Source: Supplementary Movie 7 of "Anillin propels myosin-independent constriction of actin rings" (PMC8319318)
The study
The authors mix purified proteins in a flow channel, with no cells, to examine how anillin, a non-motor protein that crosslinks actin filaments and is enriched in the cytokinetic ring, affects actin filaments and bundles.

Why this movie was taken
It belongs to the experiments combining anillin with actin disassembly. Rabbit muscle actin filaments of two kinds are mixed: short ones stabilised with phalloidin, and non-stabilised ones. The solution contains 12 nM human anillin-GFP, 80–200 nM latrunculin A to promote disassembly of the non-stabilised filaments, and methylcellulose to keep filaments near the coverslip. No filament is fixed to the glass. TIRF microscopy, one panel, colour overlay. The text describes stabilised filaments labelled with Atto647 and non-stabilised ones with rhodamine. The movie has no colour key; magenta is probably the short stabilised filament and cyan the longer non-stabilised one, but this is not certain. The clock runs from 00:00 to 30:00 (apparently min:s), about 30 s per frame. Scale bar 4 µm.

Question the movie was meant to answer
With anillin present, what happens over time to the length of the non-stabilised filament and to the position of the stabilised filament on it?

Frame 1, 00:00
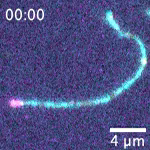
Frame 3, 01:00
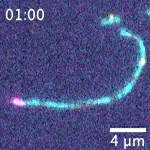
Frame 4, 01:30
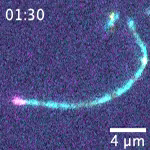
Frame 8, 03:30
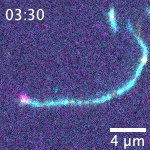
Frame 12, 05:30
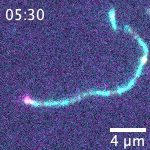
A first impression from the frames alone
Only the end with the bound stabilised filament loses actin, and polarity alone does not easily explain it. Seen: the stabilised-filament end recedes about 3 µm. The detached piece stays about 2-2.5 µm from 00:30 to 30:00. The severed piece still reaches about 2 µm from its spot, and the other break end stays about 2.4 µm from the dim gap, from 23:00 to 30:00. Known: cutting one filament gives each fragment one barbed and one pointed end. The severed piece's break end, and one end of the detached piece, must therefore share the polarity of the receding tip, if these were parts of one continuous filament. Yet neither shortens measurably, even after 27:30 while the tip is losing actin again. My notes offered polarity as the explanation; this weakens it. Inference: the anillin-bridged overlap may promote subunit loss or prevent pausing at that end, or the other ends are protected by glass contact, light damage or anillin.

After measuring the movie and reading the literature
Actin ends shrink unevenly; bound filament not required
In this movie only the actin end carrying a short stabilised filament shrinks, but in the two companion movies two bare ends shrink at similar speed, one of them before the stabilised filament reaches it, so a bound filament is not required, although whether it speeds the loss remains untested.

First, what could not be tested: no movie marks filament polarity, and none shows the same assay without anillin. Why the quiet ends are quiet, and whether a bound filament changes the rate of loss, is therefore untested.

The observation holds. In Movie 7 the end carrying the stabilised filament retreats about 3.2 µm along the contour while the label pattern stays still against a fixed spot, so actin is lost there. The detached piece stays near 2.5 µm for 30 minutes, and the two break ends stay within about 0.2 µm for 7.5 minutes. The comparison is uneven, because the bound end nearly stops between about 11 and 28 minutes and the break forms in that pause.

The reader's doubt about polarity is fair. A single filament has one barbed and one pointed end, yet both ends of the detached piece are quiet. Its actin per length is like that of the long filament, so a bundle is not indicated. Polarity may still contribute: in Movies 5 and 6 the long filament has one fast and one slow end.

The stronger idea, that the bridged overlap promotes loss, is not needed. In Movie 5 the bare tail retreats at 0.19 µm/min before the stabilised filament is reached, and the same end does not speed up afterwards. In Movie 6 a neighbour with no detectable stabilised filament loses its bare end at about 0.33 µm/min. All three bound ends also slow or pause.

Counts against this reading must be stated. Across the three movies a fast phase occurs in 3 of 3 bound ends and only 2 of 9 judged bare ends. My first report also counted the left end of the Movie 6 filament as a slow bound end; remeasurement shows about 1 µm of bare tail outside it, so it is a slow bare end. The association is therefore real in this small set. It is also what one expects if retreating ends collect stabilised filaments, as Movie 5 and Fig. S3 show, and if movies were chosen to show that event.

The best reading is ordinary: ends lose actin unequally and with pauses. The paper marks the pause in this movie and shows a wide spread of remaining lengths with anillin. Pausing in depolymerising single filaments, and side-binding proteins that alter end kinetics, are described elsewhere. Scoring every end in the raw data, including fields without stabilised filaments, would decide whether a small effect of binding remains.

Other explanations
1. The bridged overlap speeds loss or prevents pauses: about 10%. For: 3 of 3 against 2 of 9 ends. Against: pauses in 3 of 3 bound ends, no acceleration on contact in the single event, bare ends as fast.
2. Polarity (one fast, one slow end per filament) as the main cause: about 25%. For: in Movies 5 and 6 the long filament has one fast and one slow end, and a fast end would collect the stabilised filament. Against: both ends of the detached piece are quiet for 30 min and the two break ends for 7.5 min. Polarity was not marked.
3. Pauses or local protection of ends by anillin clusters or glass: about 50%, alone or with polarity. For: the upper half of the detached piece has up to 1.8 times the anillin per length of the long filament, and fixed bright spots lie on both quiet pieces. Against: break ends swing sideways (s.d. about 1.2 px), and the upper broken piece has ordinary anillin per length.
4. Light damage or photo-crosslinked subunits at quiet ends: possible, untested.
5. Quiet piece is a multi-filament bundle: about 10%; actin per length 545-609 against 356-628 on the long filament.
6. Drift, translation or bleaching: excluded for the bound end by the static pattern and stable intensity.

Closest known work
PMC8319318 (opened, source): nearest. Same: bound tip, following, pauses, tip retreat before contact. Differs: does not compare quiet ends. PMC3181223 (opened passages): single actin filaments in flow show depolymerisation pauses on a 10-min scale; ADP-actin barbed ends lose 5.8 subunits/s. Same: pausing ends. Differs: no anillin, latrunculin or bound partner. PMC4375888 (opened passages): side-binding proteins alter each end's rates, and freely swivelling pointed ends are mostly inactive (2 of 50 active). Same: quiet ends that are not stuck. Differs: other proteins, mainly growth. PMC12402178 (keyword search only): its one hit was a microtubule preparation step. PMC10949937 (abstract only): fascin bundling protects from cofilin. PMC11957145 (abstract only): light-generated ROS sever actin. Left as new: only the unreported end-by-end count in these three movies, which is small and selected.

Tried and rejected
Withdrawn: Movie 6 left end as a slow bound end, because a bare tail lies outside it. Whole-filament trackers jumped at dim gaps, and two frames of the later left-edge track also jumped (80 px in frames 28 and 40), which inflates its fitted slope of 0.056. Movie 5 right end has noisy, sign-changing slopes and its last point is a tracking jump. A fixed-band kymograph of the Movie 6 bare filament was ambiguous and was replaced by text-masked frames. Free-arm rate not measurable. No open paper on latrunculin speeding depolymerisation was found.

